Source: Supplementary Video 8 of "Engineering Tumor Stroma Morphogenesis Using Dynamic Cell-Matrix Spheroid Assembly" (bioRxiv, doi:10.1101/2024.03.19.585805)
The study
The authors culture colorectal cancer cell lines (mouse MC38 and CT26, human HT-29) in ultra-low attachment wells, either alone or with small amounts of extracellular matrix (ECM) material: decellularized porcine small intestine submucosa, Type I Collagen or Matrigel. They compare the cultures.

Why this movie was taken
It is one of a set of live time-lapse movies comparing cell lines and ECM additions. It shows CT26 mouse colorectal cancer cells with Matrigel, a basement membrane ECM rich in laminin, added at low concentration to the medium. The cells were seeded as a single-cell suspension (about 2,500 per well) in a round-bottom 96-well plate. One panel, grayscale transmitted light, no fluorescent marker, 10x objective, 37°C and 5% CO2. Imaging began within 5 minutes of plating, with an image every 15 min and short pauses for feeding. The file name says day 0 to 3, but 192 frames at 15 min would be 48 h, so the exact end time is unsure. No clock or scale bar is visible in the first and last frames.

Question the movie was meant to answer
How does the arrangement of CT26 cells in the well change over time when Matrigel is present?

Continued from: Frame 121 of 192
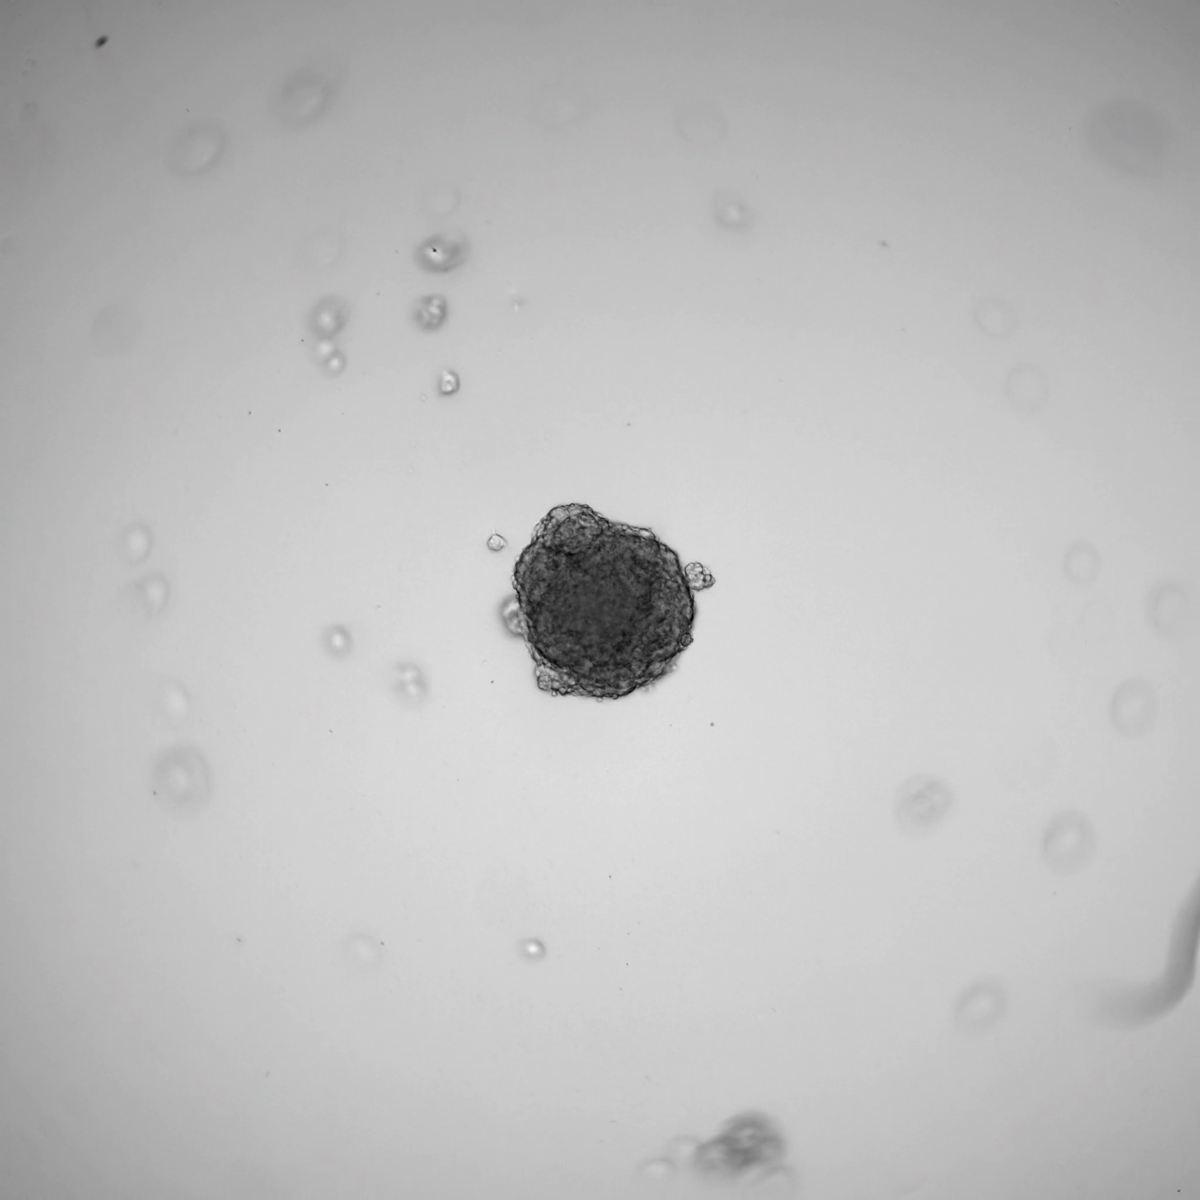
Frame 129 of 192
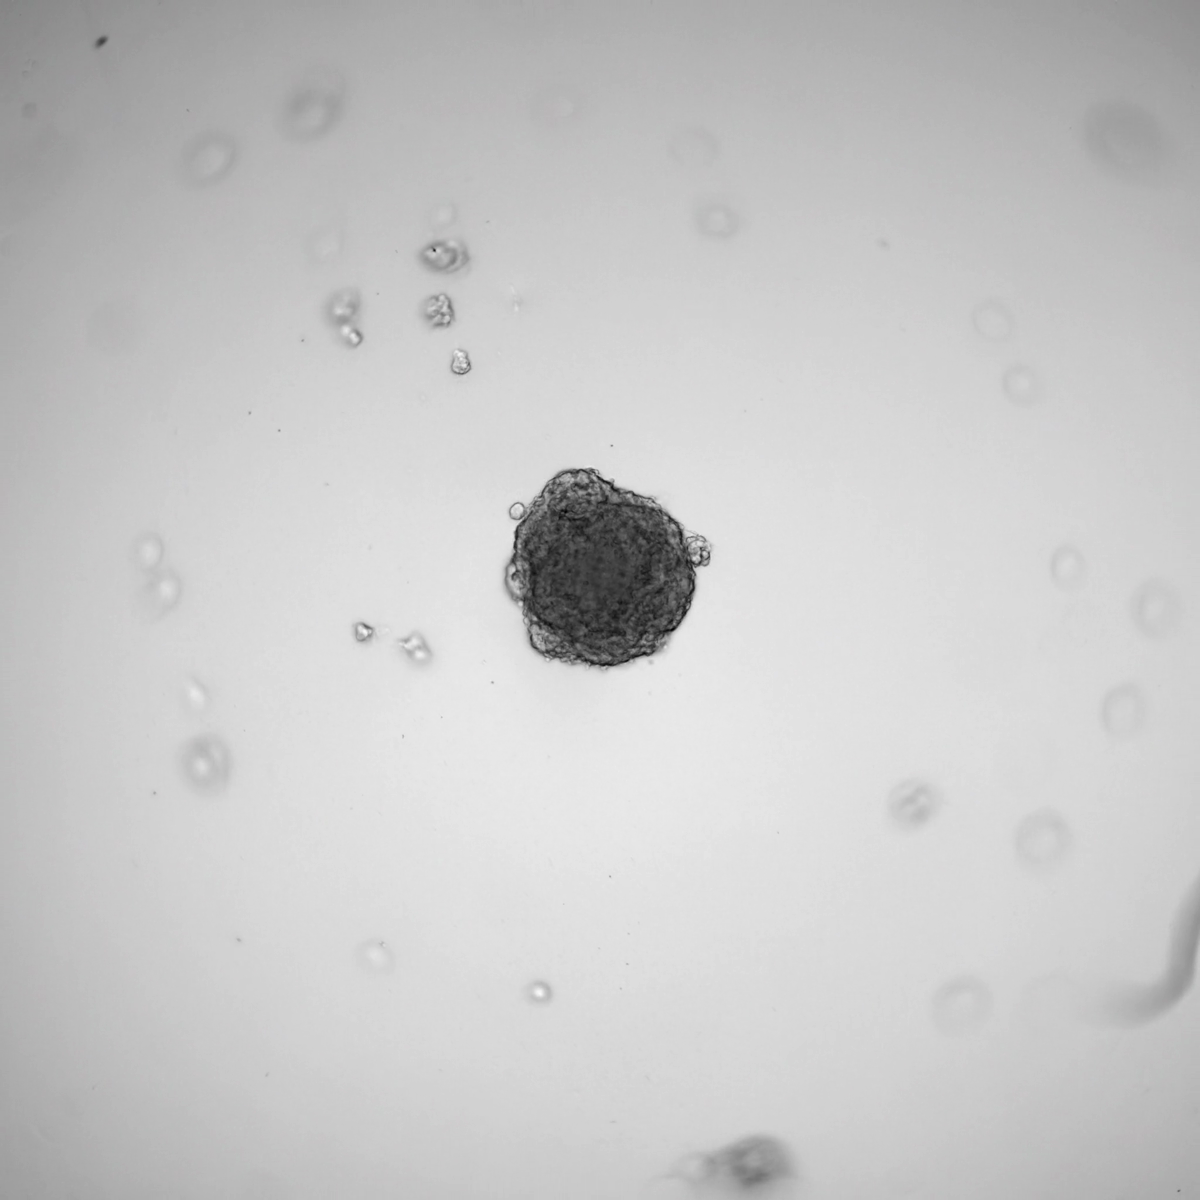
The CT26 spheroid takes in another single cell while travelling steadily toward the upper satellites, about a sixth of its diameter in two hours. That cell reaches the upper-left rim after roughly an hour and stays round there, so binding again precedes spreading. The left cluster sharpens and flattens into a low rim bulge, confirming the attachment I was unsure of. The upper shoulder and lower-left corner smooth a little, probably by slow neighbour exchange, while the right-hand pair remains a bump. The spheroid itself widens by only about 2%.

The nearest two left satellites close about a third of their gap as they move upward; one almost matches the spheroid's motion, keeping its spacing. The nearest upper cell retreats upward ahead of the climbing spheroid and the upper cluster beside the fixed speck holds still, while only the outermost upper satellites descend. A lower satellite recedes faster than the spheroid moves. This convergence toward two regions, with stretching between, fits a contracting unseen matrix, though flow could mimic it. The left pair now looks more angular, perhaps from tension or short protrusions, but sharper focus may simply reveal its shape.

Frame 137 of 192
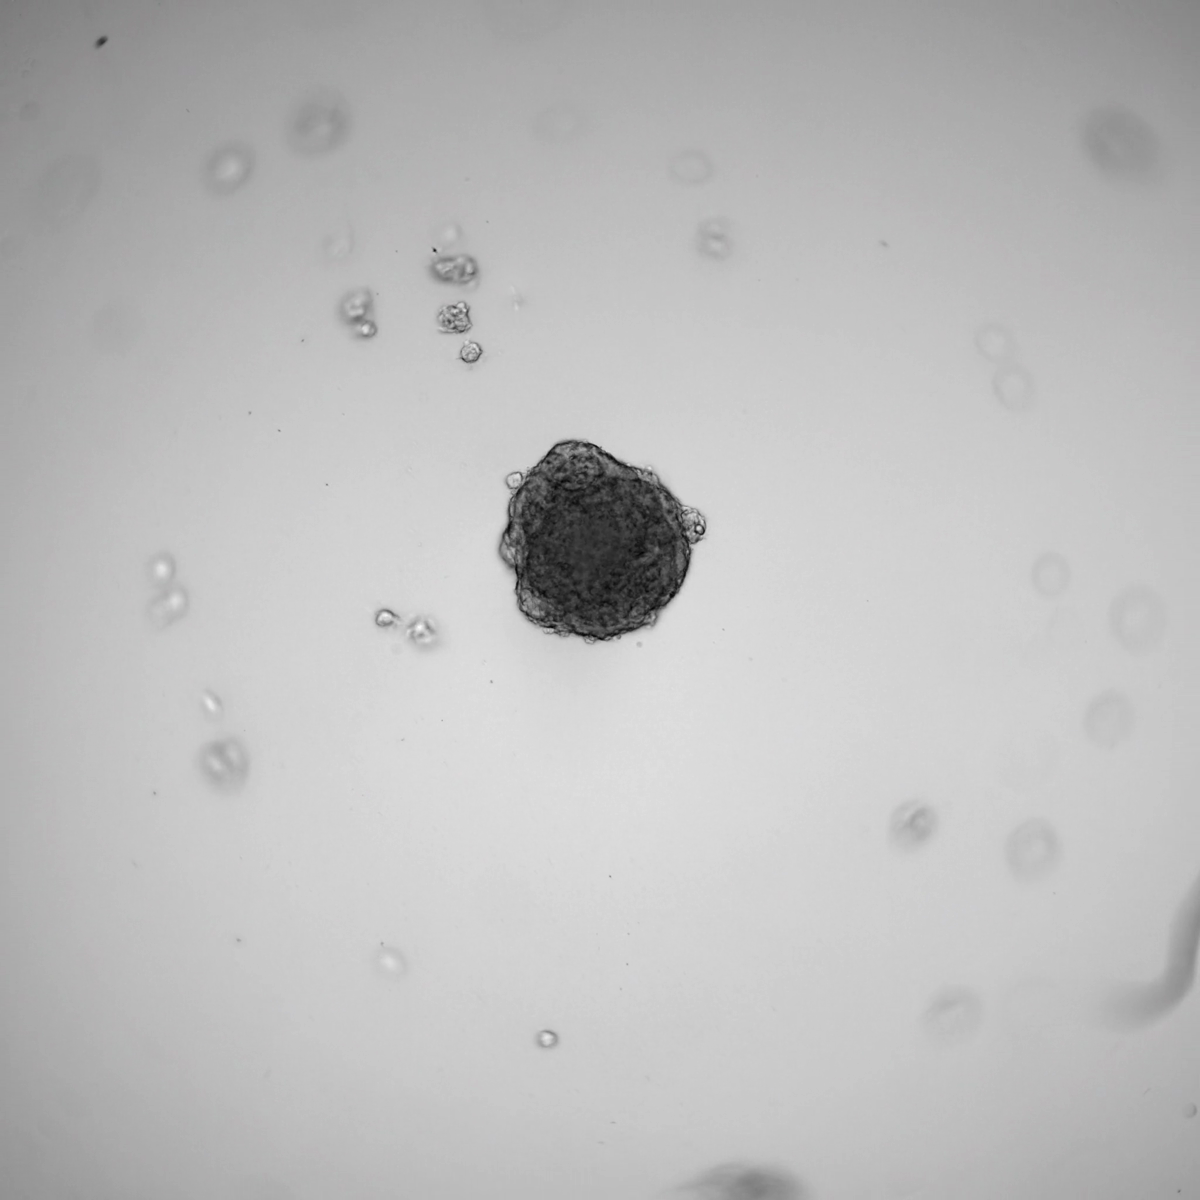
The CT26 satellites above the spheroid go on gathering among themselves, while the spheroid climbs toward them about a seventh of its diameter, slightly slower than before. The nearest upper cell rounds up and keeps moving away from the approaching spheroid toward the cluster behind it, which now comes down to meet it. This supports a second gathering point, but the groups have not merged.

At the left, two satellites close about a third of their gap, and the outer cell has a short point toward its neighbour, possibly a protrusion or attached strand. Farther out, flank cells move inward and downward while the spheroid rises, and the lower cell recedes quickly. Such opposing motion keeps circulating flow as plausible as matrix contraction.

The right-hand pair tucks closer into the rim, probably by widening its contacts, whereas the upper-left cell stays round after docking. The spheroid widens by only about 1%, so its enlargement is slowing.

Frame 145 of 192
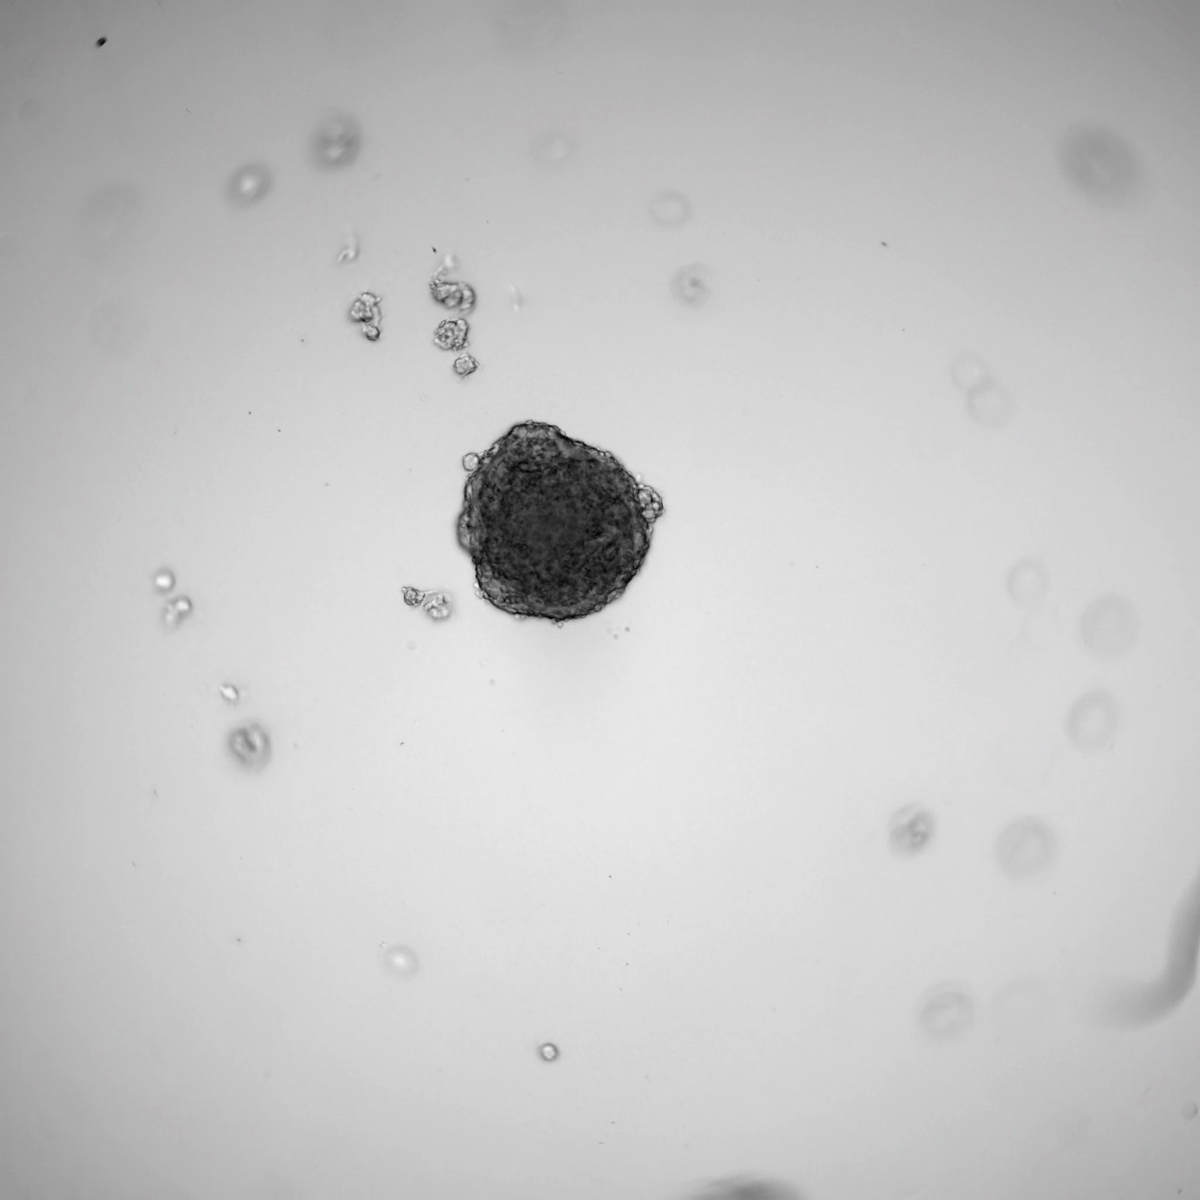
The CT26 satellites and the spheroid now converge on a region above and to the left of the spheroid. The spheroid moves about a quarter of its diameter in two hours, more leftward than before, while left and right flank satellites travel inward and the upper groups descend. The nearest upper cell hardly moves for about the first hour, then turns back toward the spheroid, so my case for a separate upper gathering point weakens. Clusters behind it descend farther, crowding the chain, as a contracting unseen matrix would predict. Flow remains possible, and the far-lower cell still recedes.

The nearest left pair closes over half its distance to the spheroid. Its outer cell extends a thin link toward its partner and the two nearly meet, consistent with a contractile protrusion or strand. Focus sharpens on both.

The docked upper-left cell stays round, the right-hand group remains a bump, and the spheroid widens by only 1–2%: transport now outpaces absorption.

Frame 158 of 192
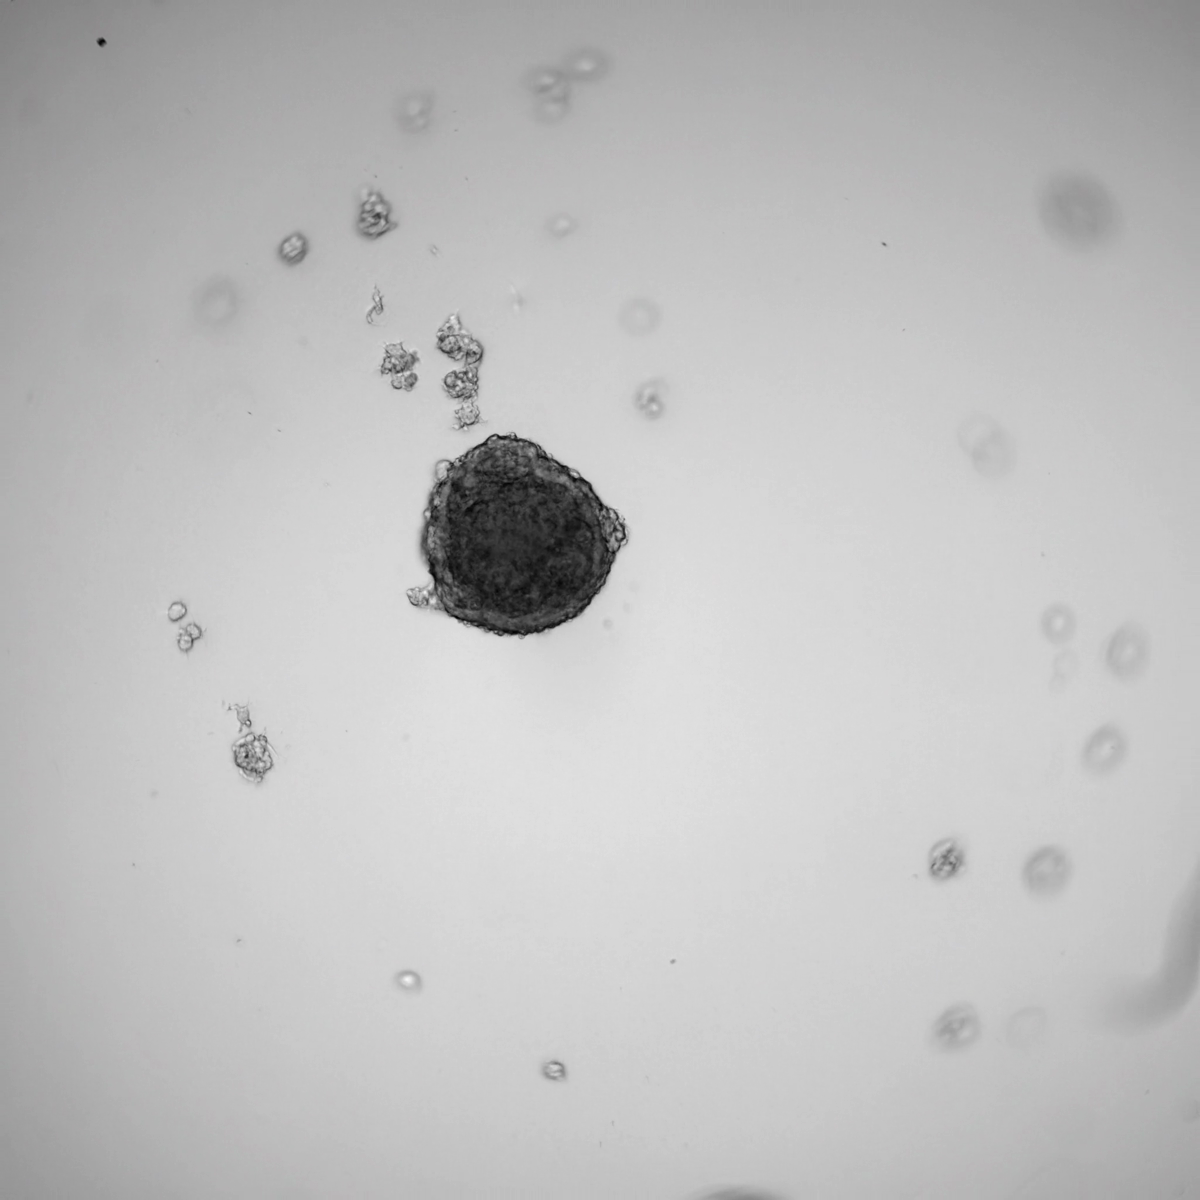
The CT26 satellites keep closing on the spheroid from above and from the left, but the all-round convergence breaks down. Over about 3 hours the spheroid stops climbing, drifts slightly downward and shifts about a fifth of its diameter left. The nearest left pair docks mainly because the spheroid reaches it: the inner cell contacts the rim after roughly an hour and blends in, while its partner still projects.

The upper chain descends with almost constant spacing, as linked cells would, and nearly touches the rim. Its lowest cell grows ragged, possibly with short protrusions or matrix-bound strands. A neighbouring cluster closes sideways on the chain.

Lower-right satellites now move steadily outward and nearly everything gains a downward component, while specks stay fixed. One contracting matrix centred near the spheroid no longer explains this; slow flow, or pull towards another site, becomes more plausible.

The docked upper-left cell broadens its contact, and the right-hand group becomes a wedge, showing slow absorption. The spheroid barely grows.

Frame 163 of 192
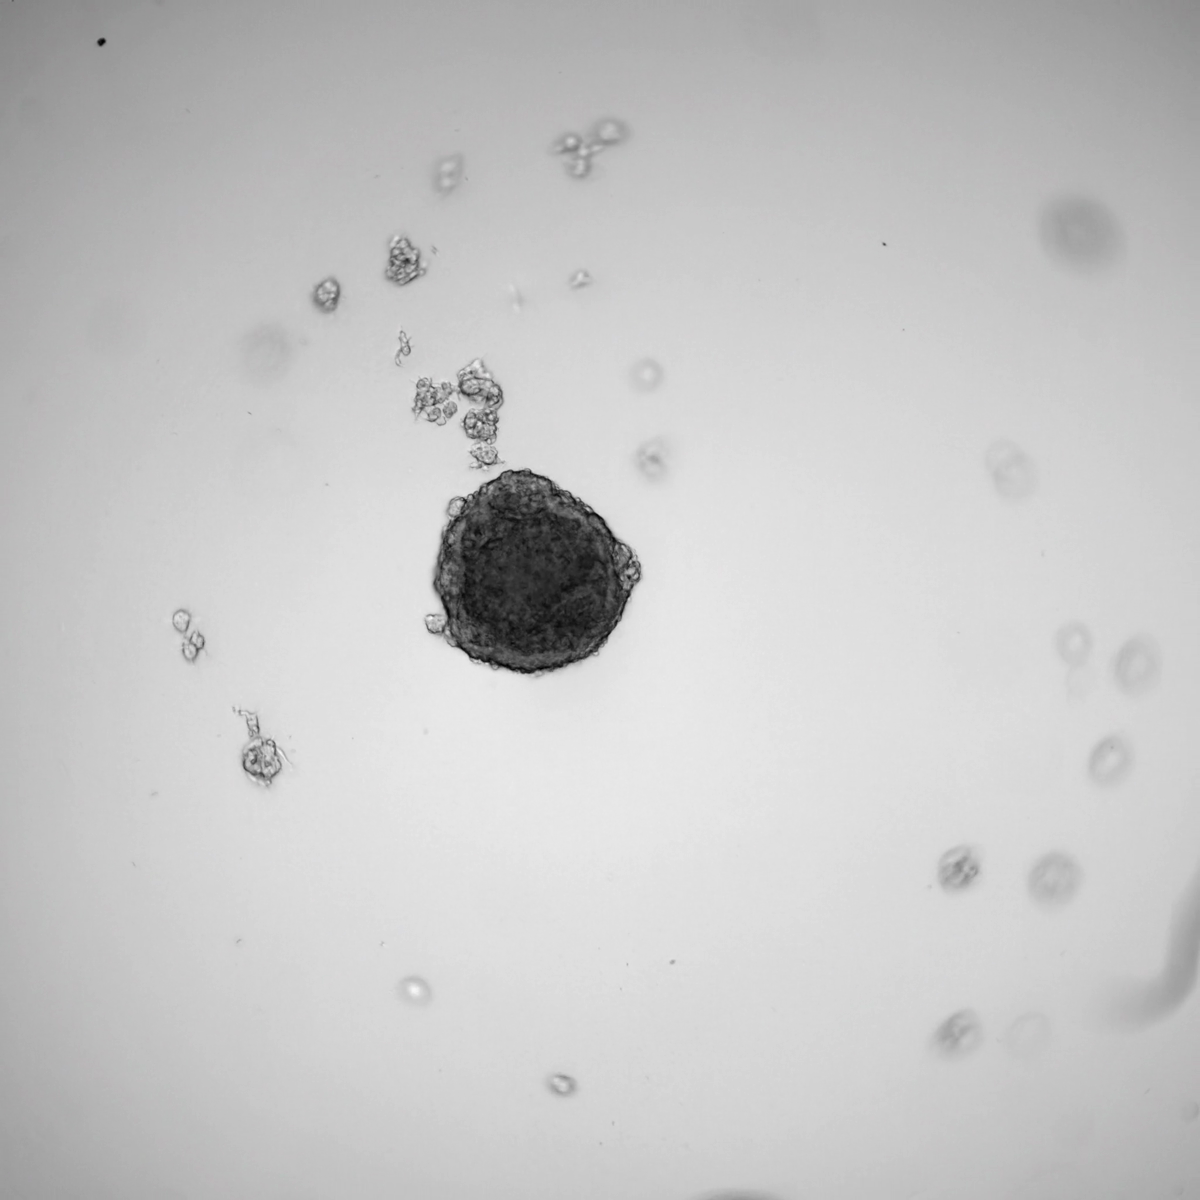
The spheroid now reverses course, carried with its upper satellites in one brief surge. In about 75 minutes it moves downward and slightly right by roughly a fifth of its diameter, mostly within one half-hour, while left and lower satellites move little and the specks stay fixed. A surge confined to the spheroid and the satellites above it, and spread over at least two successive images, is not what a single jolt to the well would give; slip or tearing of an unseen matrix sheet, or a passing local flow, would fit. On Matrigel, other carcinoma cells tear the gel by myosin-driven contraction [PMC6834294]. Upper satellites travel fastest, so convergence from above continues, whereas lower-right clusters still drift outward.

Local gathering continues within this transport. The cluster beside the upper chain closes its gap and reaches it, apparently touching. The chain's lowest cell, with fine spikes at its base, keeps nearly the same narrow gap from the spheroid, as a tether or shared flow would allow; docking is not evident.

The projecting lower-left cell becomes rounder and more compact against the rim, probably through cortical tension. The other docked cells change little and the spheroid does not visibly grow.

